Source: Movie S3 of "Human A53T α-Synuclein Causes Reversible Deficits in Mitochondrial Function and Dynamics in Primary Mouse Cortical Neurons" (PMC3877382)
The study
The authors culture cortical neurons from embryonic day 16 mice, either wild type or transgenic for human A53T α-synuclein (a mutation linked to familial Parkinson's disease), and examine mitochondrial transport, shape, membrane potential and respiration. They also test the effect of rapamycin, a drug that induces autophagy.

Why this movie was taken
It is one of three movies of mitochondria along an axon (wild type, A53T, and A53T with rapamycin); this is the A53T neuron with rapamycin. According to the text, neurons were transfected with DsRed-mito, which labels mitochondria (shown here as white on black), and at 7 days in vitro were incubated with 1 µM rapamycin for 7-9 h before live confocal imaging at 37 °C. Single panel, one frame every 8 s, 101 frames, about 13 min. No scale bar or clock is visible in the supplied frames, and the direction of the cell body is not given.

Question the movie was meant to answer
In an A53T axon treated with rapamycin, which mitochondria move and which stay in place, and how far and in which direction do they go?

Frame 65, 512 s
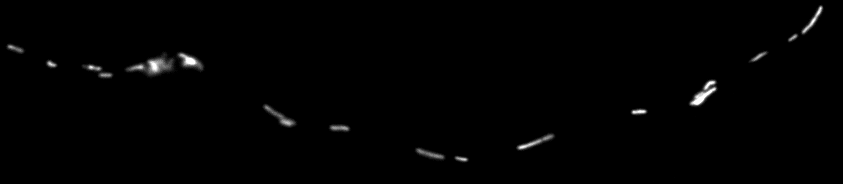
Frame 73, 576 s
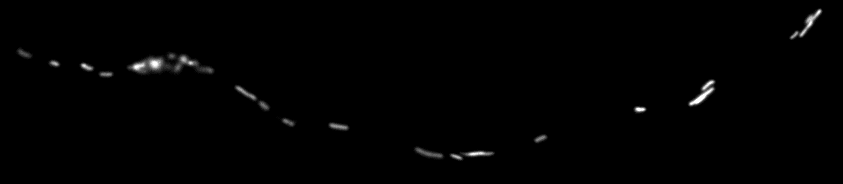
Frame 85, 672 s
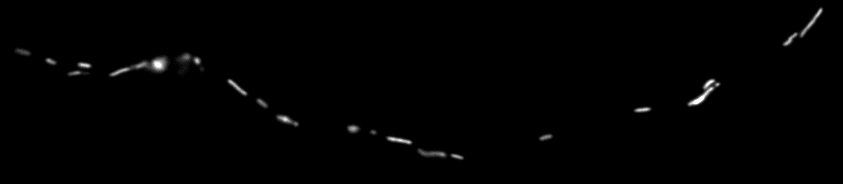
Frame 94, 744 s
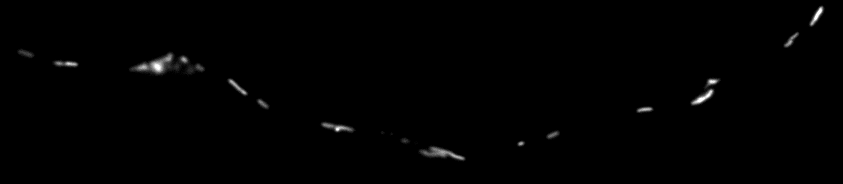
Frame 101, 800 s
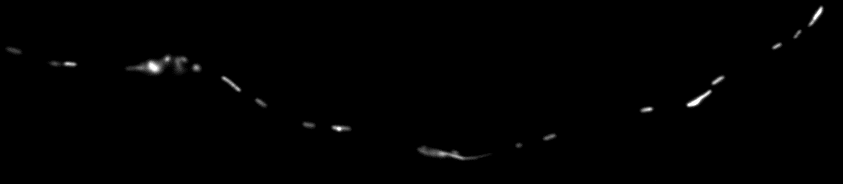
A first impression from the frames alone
Bright mitochondrion slides over a dim neighbour for over a minute without evening out, then returns. Frames: the brighter rod from the long-rod site abuts the short rod at 576 s, lies over the short rod and irregular body at 592-640 s, is free at 672-680 s, and most likely is back over them by 696-704 s. The irregular body looks as dim after contact as before, and the traveller stays bright. Knowledge: full fusion mixes matrix proteins. Inference: they stay separate in prolonged contact, and the slow crossing compared with earlier runs points to drag, opposing motors or weak tethering between mitochondria. It is notable that escape was reversed so soon, as if the traveller were pulled back to the same partners.

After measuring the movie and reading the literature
Passing mitochondria touch without sharing contents
In one nerve-cell axon, one bright mitochondrion slid slowly over two parked ones, came free still bright, paused, and shot back over them within two frames, with none of the large brightness change that full mixing of contents would give.

Mitochondria in an axon must get past one another, and each meeting could end in fusion, which mixes their matrix proteins, or in a simple pass. This is one measured example of a pass (1 of 1). Its mechanism cannot be tested here: there is no second label, depth information or fast imaging.

A bright rod leaves the long-rod site by frame 72, meets a short rod at 73-74, slides over it and a dimmer body, and is free at frame 84. Most overlap frames show separate outlines. In frame 87 its place is empty and a smeared rod lies over both partners; in frame 88 it sits on the short rod. The three bodies sum to about 34-35 thousand units before and 35.5 after, so no other bright body is needed. The observation, return included, is confirmed.

Did contents mix? Across the first contact the traveller kept 96% of its signal, the dim body 87% and the short rod 89%; references elsewhere kept 79-90%. Bleach-corrected, the dim body changed by -2% to +2% (95% limits -8% to +8%). Complete equalisation would have left it 25-30% brighter, so it is excluded for this contact; small or electrical exchange is not. One result is awkward: the traveller rose 8-11% relative to references, the opposite of loss by mixing, which shows systematic error of that order. Overlap sums also wander, because the background is clipped. The second contact has no after-period and cannot be judged.

Drag or tethering is weaker. Movement in contact was slow, about 5 pixels per frame, and the rod stopped only 4-8 pixels beyond the dim body before returning, as a tether might allow. But it also dawdled at its origin, and it recrossed the dim body within two frames. Being 'pulled back' is not shown; bidirectional movement suffices. By eye, separate outlines also persist during a visit elsewhere in this movie, and a pass without merger occurs in 1 of 2 other movies, the wild type; neither was measured.

The source paper's passages do not discuss the event, but its Fig 6A kymograph seems to plot this axon mirrored. That panel says 12 s per frame, the legend 8 s, so contact lasted about 72 or 108 s.

The behaviour is known. Stationary mitochondria act as roadblocks to passing ones in zebrafish axons, and one contact in 14 fuses in cultured cortical neurons. What remains new is a hint, from one event, that resistance to passing may differ with direction.

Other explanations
1. Weak tether or drag specific to these partners: about 12%. For: about 5 px/frame in contact, pauses at the short rod (f75-78) and with the tail on the dim body (f80-83), a stop only 4-8 px beyond it, then return to the same pair. Against: the return crosses the dim body within one to two frames, and the rod also dawdled at its origin (f59-67). No bridge is visible at f84-86, but a dim one could be lost in the clipped background. Untested directly.
2. Full fusion then fission in the first contact: below 3%; the dim body shows no such gain.
3. Brief partial fusion or electrical coupling with little protein exchange: about 5%; transfer under roughly 8% of the dim body's signal cannot be seen.
4. Overlap in projection without touching: not separable from the best explanation, which does not require contact; no z data.
5. The f87-88 body is another organelle: below 3%; mass balance and the f87 smear argue against it.
6. Full fusion in the second contact (f91-101): untestable, as the movie ends before separation; the more even look at f92-94 comes with a dip in total signal.

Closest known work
Nearest: PMC6579510 (opened by passages): zebrafish axons in vivo; mitochondria near a stationary one pause more, and stationary mitochondria act as roadblocks that trigger a slower state in passing organelles; transient direction changes often go with longer pauses. Same: slowing at a parked neighbour, pause, reversal. Differs: millisecond tracking, brief slow states, no intensity test.
PMC4798454 (opened in full, a short abstract): in cultured cortical neurons one in 14 contacts gives fusion. Same cell type and outcome; no single trace.
PMC4705540 (opened by passages): fly axons; movers pass by or are retained to fuse, with abrupt recovery of bleached stationary mitochondria. Differs: positive exchange.
PMC3981180 (opened by passages): contiguous mitochondria couple electrically without mixing matrix protein; not transport.
PMC9437119 (opened by passages): cites Wong 2019 for Drp1-dependent inter-mitochondrial untethering; that paper, PMC6726396, could not be opened and is only a lead.
PMC13131547 and PMC8216566, opened by passages: models of collision and of passing with exchange.
Left as new: only the slow-out, fast-back asymmetry over the same pair, in one event.

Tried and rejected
Artefacts: the free traveller peaks at 187-251, near but not at saturation; drift about a pixel at most sampled frames; no duplicate frames. Drag as a sufficient cause: weakened by the fast return and by slow movement at the origin. Another organelle at f88: rejected by mass balance. The x~630 visit (f12-21, and another f28-37) was not counted as a repeated return, because the mover's identity between f21 and f28 is uncertain and the bodies are saturated. Drug or mutation specificity: not supported, since a pass without visible merger occurs in wild-type S1, though no rates were compared.

